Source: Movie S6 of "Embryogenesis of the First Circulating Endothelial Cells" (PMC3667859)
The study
The authors use time-lapse imaging of living quail embryos cultured outside the egg to study where the endothelial cells found in early embryonic blood come from, inside the embryo proper or outside it.

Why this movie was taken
To follow cells of known origin. A wild-type Japanese quail embryo was electroporated at stage HH4- in the primitive streak with a plasmid for a mitochondrial fluorescent protein, targeted so that only intra-embryonic mesoderm is labelled. The label is not specific to a cell type. The embryo was also injected with red QH1 antibody (quail endothelial marker), but that channel is not shown. Left: DIC. Right: Mito-YFP in white (called Mito-GFP in parts of the paper). Ventral view, so the embryo's right side is on the left; images combine several focal planes. The white box is the authors' region of interest. Clock 0.0 to 18.0 h, about 8 min per frame; scale bar 100 µm according to the caption.

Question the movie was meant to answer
How do labelled cells of intra-embryonic origin, especially those in the box, behave over time, and where do they end up?

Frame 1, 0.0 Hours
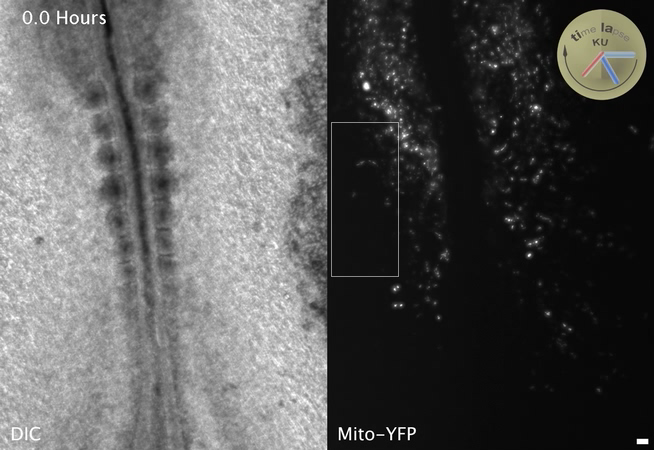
The quail embryo is laying down its trunk and its first blood vessels together. About seven pairs of somites flank the neural tube and notochord, and caudal to them the paraxial mesoderm is still unsegmented. This stage normally comes before blood circulates. In avian embryos, mesoderm that has left the streak forms somites and lateral plate, and some of it becomes angioblasts that assemble the dorsal aortae, the endocardium and a lateral vascular plexus. Yolk-sac mesoderm separately forms blood islands; the dark, mottled tissue at the embryo's far left margin is probably part of that territory. Once the heart drives flow, the two vascular beds share one circulation, so a cell's position no longer reveals its origin.

Mito-YFP solves this by marking descendants of electroporated streak cells, whatever their fate. These have already spread into two bands flanking an unlabelled midline, dense rostrally and sparser caudally and laterally, as expected if they left the streak as mesoderm. The boxed area, lateral to the right somites, holds only a few faint cells, one group drawn out in a short line that could be early vascular cells, though the label cannot show this. The test is whether such cells stay in tissue or vessel wall, or detach into the blood.

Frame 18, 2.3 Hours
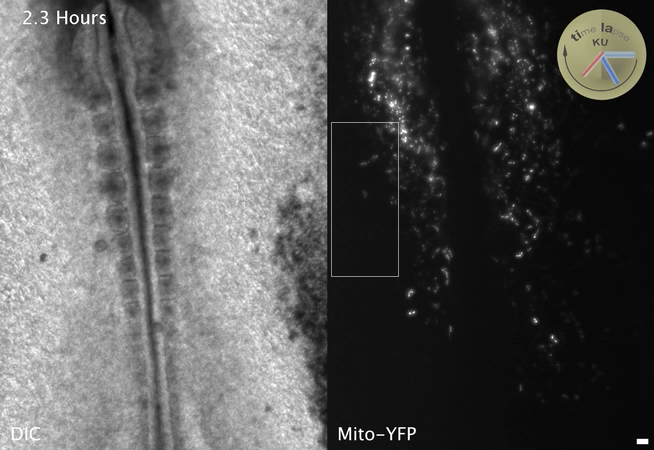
The trunk is elongating and narrowing while it segments. Paraxial mesoderm has cut roughly one to two further somite pairs from its caudal end, in keeping with the avian clock of about 90 minutes per pair. At the rostral edge, the darkening arch across the midline is probably the advancing foregut and heart folds.

The Mito-YFP cells on both sides have shifted toward the midline, clearest in the caudal pairs beside the unsegmented mesoderm, while the midline barely moved. Neighbours largely keep their order, so tissue convergence probably carries much of this movement; individual migration could add to it. The few box cells have also crept medially and still form a short oblique line, compatible with angioblasts heading toward the forming aorta but not proof of it.

No labelled cell has visibly entered flow. The drifting round bodies look far too large for blood cells and are probably yolk droplets.

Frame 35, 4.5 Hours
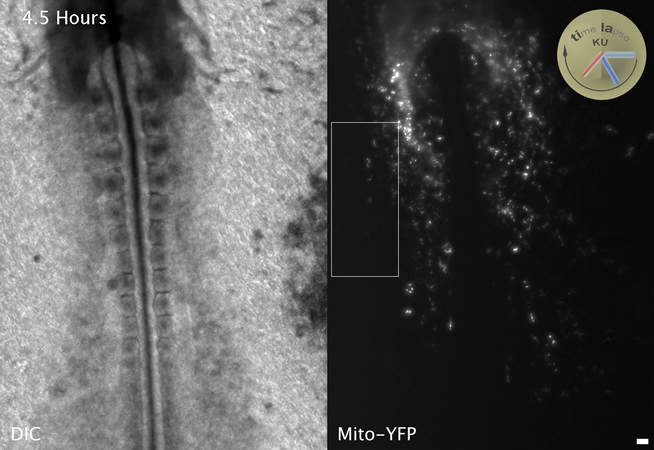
The embryo is closing its foregut and bringing the paired heart-forming regions together while the trunk keeps segmenting. The anterior intestinal portal, the arch where the foregut opens onto the yolk, has moved caudally relative to the somites. Mito-YFP cells now line this arch and bridge the midline rostrally, so streak-derived mesoderm is travelling with the folding endoderm. These cells probably include precardiac mesoderm and endocardial precursors. The bright right-hand group has swung medially with the fold. Caudally, one or two further somite pairs have formed, and the lateral mesoderm has become mottled, perhaps as vascular cells cluster or the coelom opens.

The few box cells have turned from an oblique line into a loose string roughly parallel to the axis. This fits angioblasts entering a plexus, but also passive tissue shear. Their slow, gradual shift gives no sign of blood flow.

The dark left-margin tissue has broken into clumps and shrunk, so adherent yolk is as plausible as the blood-island territory suggested earlier.

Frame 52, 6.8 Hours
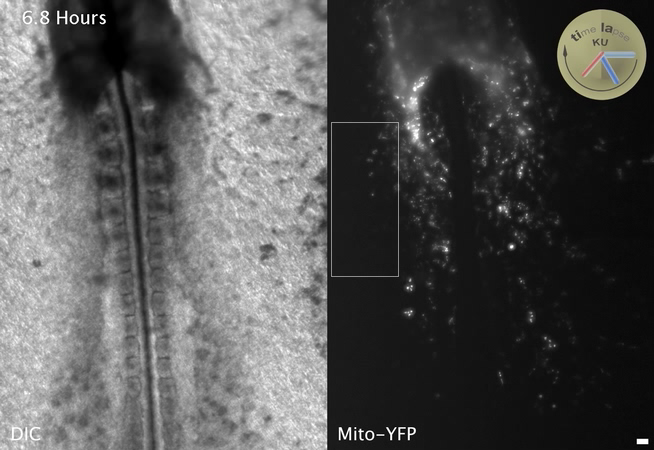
The embryo is extending its foregut and probably building the heart tube as the trunk segments. The anterior intestinal portal has advanced caudally to the level of the most rostral somites, beneath enlarging dark folds. Mito-YFP cells on the embryo's right have packed along its rim, and hazy label now lies rostral to it. This fits streak-derived mesoderm, probably partly precardiac, being carried into the ventral folds as they meet. No beating can be judged at this frame interval.

Caudally, one or two more somite pairs have formed. The lateral mesoderm there has resolved into discrete dark clusters, separated from the somites by lengthening clear strips. The clusters may be angioblast or blood-forming aggregates, and the strips may be opening aorta or coelom; DIC cannot decide.

The box cells keep their loose axial string and have moved only slightly, mostly rostrally and medially, while a few more labelled cells are visible near the box's rostral-medial corner. Their gradual movement still fits cells held in tissue or an immature plexus, with no visible sign of circulation.

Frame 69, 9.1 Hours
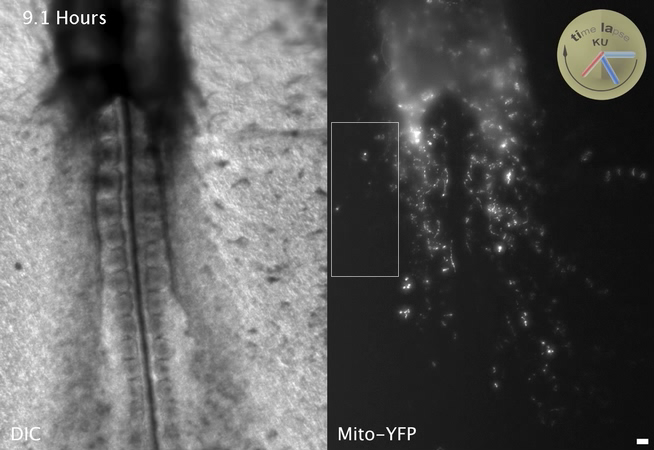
The plexus lateral to the trunk is probably beginning to carry fluid, because a streak-derived cell in the box is displaced faster than cells crawl. Until 7.7 h the string drifts together. By 7.9 h it has lost one cell, and an equally bright one lies about one and a half somite lengths away, caudally and laterally, while its neighbours stay in place. It is probably the same cell. It reaches the box's lateral margin by 8.4 h and pauses there until 9.1 h; a small lateral slip of the whole group at 8.3 h accounts for part of that later path. Detachment into a lumen followed by lodging explains this jump and pause better than migration or tissue shear. In quail, plexus tubes at about this stage already conduct a rudimentary circulation (PMC2939056). Flow itself is not visible, and the label cannot show that the cell is endothelial.

A sharp longitudinal boundary has appeared lateral to the somites on both sides and extends caudally; it could be the dorsal aorta's lateral margin, a lateral plate fold or the nephric duct. Between these boundaries, Mito-YFP cells have gone from scattered spots to axial chains and, by 8.7 h, rings about one somite long. This fits angioblasts joining into aortic wall and loops around somites, but somite cells themselves could look similar. The foregut keeps lengthening.

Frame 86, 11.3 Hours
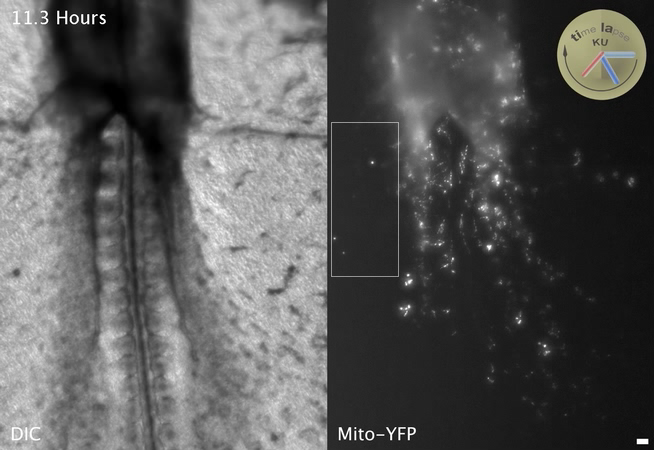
The trunk vessels probably move loose cells intermittently while the gut and body wall fold. In the box, the paused lateral cell is gone by 9.2 h. At 10.0 h a labelled cell appears at the field's lateral edge, about one somite length further caudal, possibly the same cell. By 10.1 h the brightest rostral cluster has lost much of its label, and a bright point lies nearly two somite lengths away, caudal and slightly lateral, close to where the first displaced cell landed at 7.9 h. It holds there until 10.8 h and is gone by 10.9 h. This second jump along a similar path favours a shared vascular channel in which streak-derived cells detach, lodge and are released. Defocus could explain the losses, but not a matching arrival; identity between frames remains inferred. The edge cell gains a faint companion by 10.5 h, and with one rostral cell these shift only slowly to 11.3 h, so any flow does not carry every cell.

The anterior intestinal portal gains most of a somite length, and dark ridges run laterally from it on both sides, perhaps splanchnopleuric folds or forming vitelline veins. The boundary lateral to the somites advances by nearly two somite lengths, as aorta or nephric duct would. Medially, the rings give way to axial chains, some converging on the midline behind the portal. This fits aortic assembly without proving endothelial fate.

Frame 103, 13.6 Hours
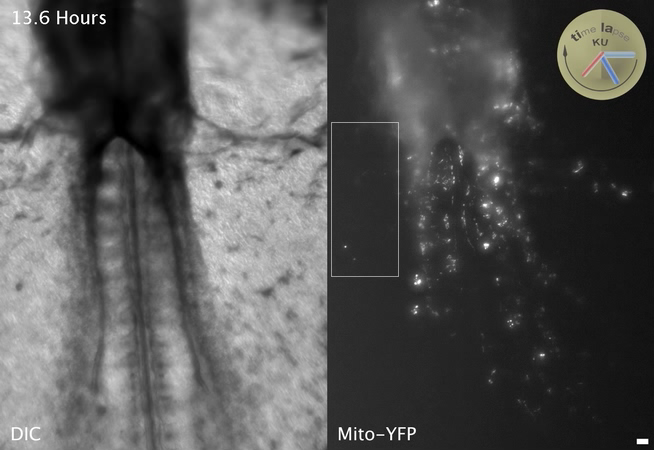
The embryo still loses streak-derived cells from the box abruptly, while those that stay move with the tissue. The most rostral of the three Mito-YFP points drifts slowly medially until 12.7 h, then is absent by 12.8 h, with no matching arrival in the box. The two caudal points stay visible through the loss and keep inching medially, one later dimming, so a focus change across the whole box is unlikely. After the earlier jump-and-pause displacements, a weakly attached cell swept away is a good explanation, though death or local defocus could look similar. About seven starting somite pairs plus nine more at the avian pace gives roughly 16. Regular circulation probably begins near then, after the intermittent displacements already seen.

Most other labelled cells, including the lateral group on the embryo's left, shift gradually with their neighbours, as tissue or vessel wall would. This contrast argues that the box jumps are not movements of the whole embryo.

The foregut opening gains almost one somite length, the flanking lateral mesoderm narrows, and the lateral boundary extends caudally. The strands beside the portal now branch, strengthening the case for vitelline veins, which would return yolk-sac blood to the heart.

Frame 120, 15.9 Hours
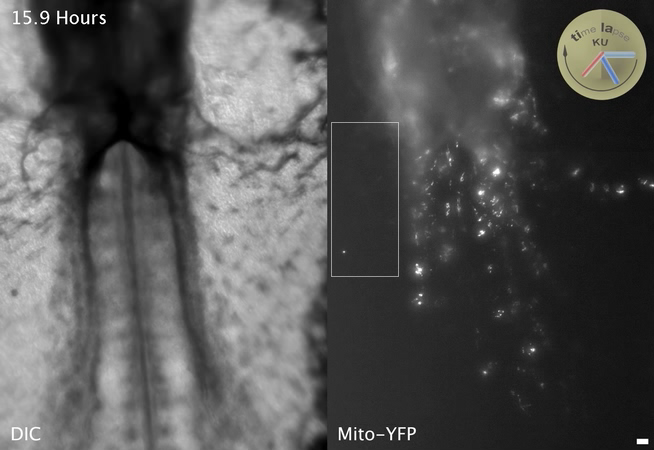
The embryo is probably remodelling its venous inflow into larger channels as circulation begins. Beside the portal on the embryo's right, rounded clear compartments outlined by dark strands appear by 14.7 h and enlarge. On the left, the single strand becomes a branching mesh. This fits a vitelline plexus widening under filling or flow, though folding splanchnopleure could contribute, and DIC cannot separate lumens from the spaces between vessels.

In the box, the lateral Mito-YFP cell stays almost in place, slipping slightly caudally. Its faint companion dims near 14.5 h, recovers, and by 15.2 h lies about a quarter of a somite length further medial, level with the first. It holds until 15.5 h and is gone by 15.6 h, while the first cell keeps its brightness. This small step, pause and loss resembles the earlier displacements and could be another weakly attached cell released into a vessel. It is too faint to exclude defocus or death.

On the left, further labelled cells enter from the lateral edge and draw medially with the existing row. This probably reflects tissue convergence, since the row keeps its order. Caudal trunk cells move rostrally together relative to the portal, so foregut closure continues.

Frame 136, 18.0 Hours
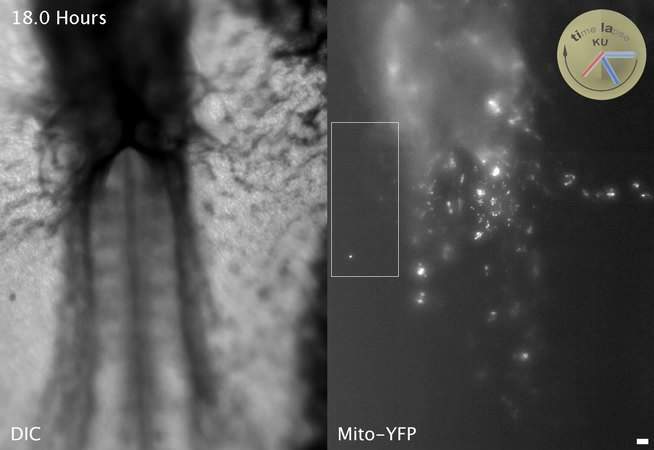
The embryo appears to be extending its vitelline venous network while the few labelled box cells stay put. On the embryo's left, the coarse strand network beside the portal gives way from about 16.5 h to a finer mesh that fills the formerly clear area rostral to it and spreads caudally. This fits plexus growth or remodelling, which would bring yolk-sac blood to the heart, though advancing splanchnopleure or a focus change could look similar. The row of Mito-YFP cells there draws slightly medially in order, as tissue-held cells would.

In the box, the bright lateral cell creeps medially and caudally. A faint point nearer the trunk, visible from 16.3 h, drifts the same way, so both probably ride with tissue. Neither is swept off, although frames 8 minutes apart would miss fast blood-borne cells.

The portal gains less than half a somite length. Thus most streak-derived cells end in trunk or vessel-like tissue. A few box cells were earlier displaced abruptly, paused and vanished, which favours entry into vessels; the bright cell that remains came in from the lateral edge of the field, so streak-derived cells end up far lateral to the trunk.

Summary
Mesoderm that has left the primitive streak builds somites, lateral plate and angioblasts, and the angioblasts assemble vessels that later join the yolk-sac network. At 0.0 h, Mito-YFP marks this mesoderm in two bands beside an unlabelled midline, next to about seven somite pairs. By 4.5 h the trunk has narrowed and added somites, and labelled cells line the anterior intestinal portal as the foregut and probably the heart region fold. By 9.1 h a longitudinal boundary lies lateral to the somites (aortic margin, coelomic fold or nephric duct), and medial cells form chains and somite-sized rings that suggest vessel assembly. By 13.6 h dark strands, probably vitelline veins, reach the portal; by 18.0 h they have become a mesh on the embryo's left. Most traceable cells shift with their neighbours, as tissue-held cells would, but from 7.9 h a few box cells are displaced abruptly. Neither heartbeat nor blood flow can be seen directly.

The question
The few box cells begin beside the right somites (0.0 h) and form a loose axial string by 4.5 h. Between 7.7 and 7.9 h one apparently jumps about one and a half somite lengths caudally and laterally, pauses at the box's lateral side, and is gone by 9.2 h. At 10.1 h a second apparent jump of nearly two somite lengths ends near the same place; that cell stays until 10.8 h, then vanishes. Further abrupt losses follow at 12.8 h and 15.6 h. One bright cell, which entered from the lateral edge at 10.0 h, remains at 18.0 h. Jump, pause and loss, while neighbours barely move, favour intra-embryonic mesoderm cells detaching, being carried in early vessels and lodging there. The links between frames are inferred, single losses could be death or defocus, and endothelial identity needs QH1. Where the lost cells finally settle is not shown.

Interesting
1. Labelled cells on the embryo's left form a row perpendicular to the trunk, visible at 9.1 h and, at 18.0 h, overlying the vitelline mesh. Streak-derived cells might help build these vessels. The row is clear, its vascular identity a guess; overlaying QH1 and sectioning would test it.

2. The two large box jumps, about 2.2 h apart (7.9 and 10.1 h), head the same way and end at nearly the same spot, where the second cell stays about 40 minutes. A narrow or branching vessel there might trap passing cells. The shared endpoint is measured, the trap speculative, with only two cases. Filling the plexus with a fluorescent plasma tracer and imaging every second, with and without stopping the heart, would test whether flow carries the cells along one channel.

3. Portal descent relative to the trunk slows progressively, from about one somite length per 2.3 h before 9.1 h to roughly half by 15.9 h and a third by 18.0 h, while the mesh expands. Venous connections might tether the folds, or culture might limit closure. The slowing is fairly certain, the cause speculative. Cutting the lateral strands, or comparing embryos in the egg, would test this.

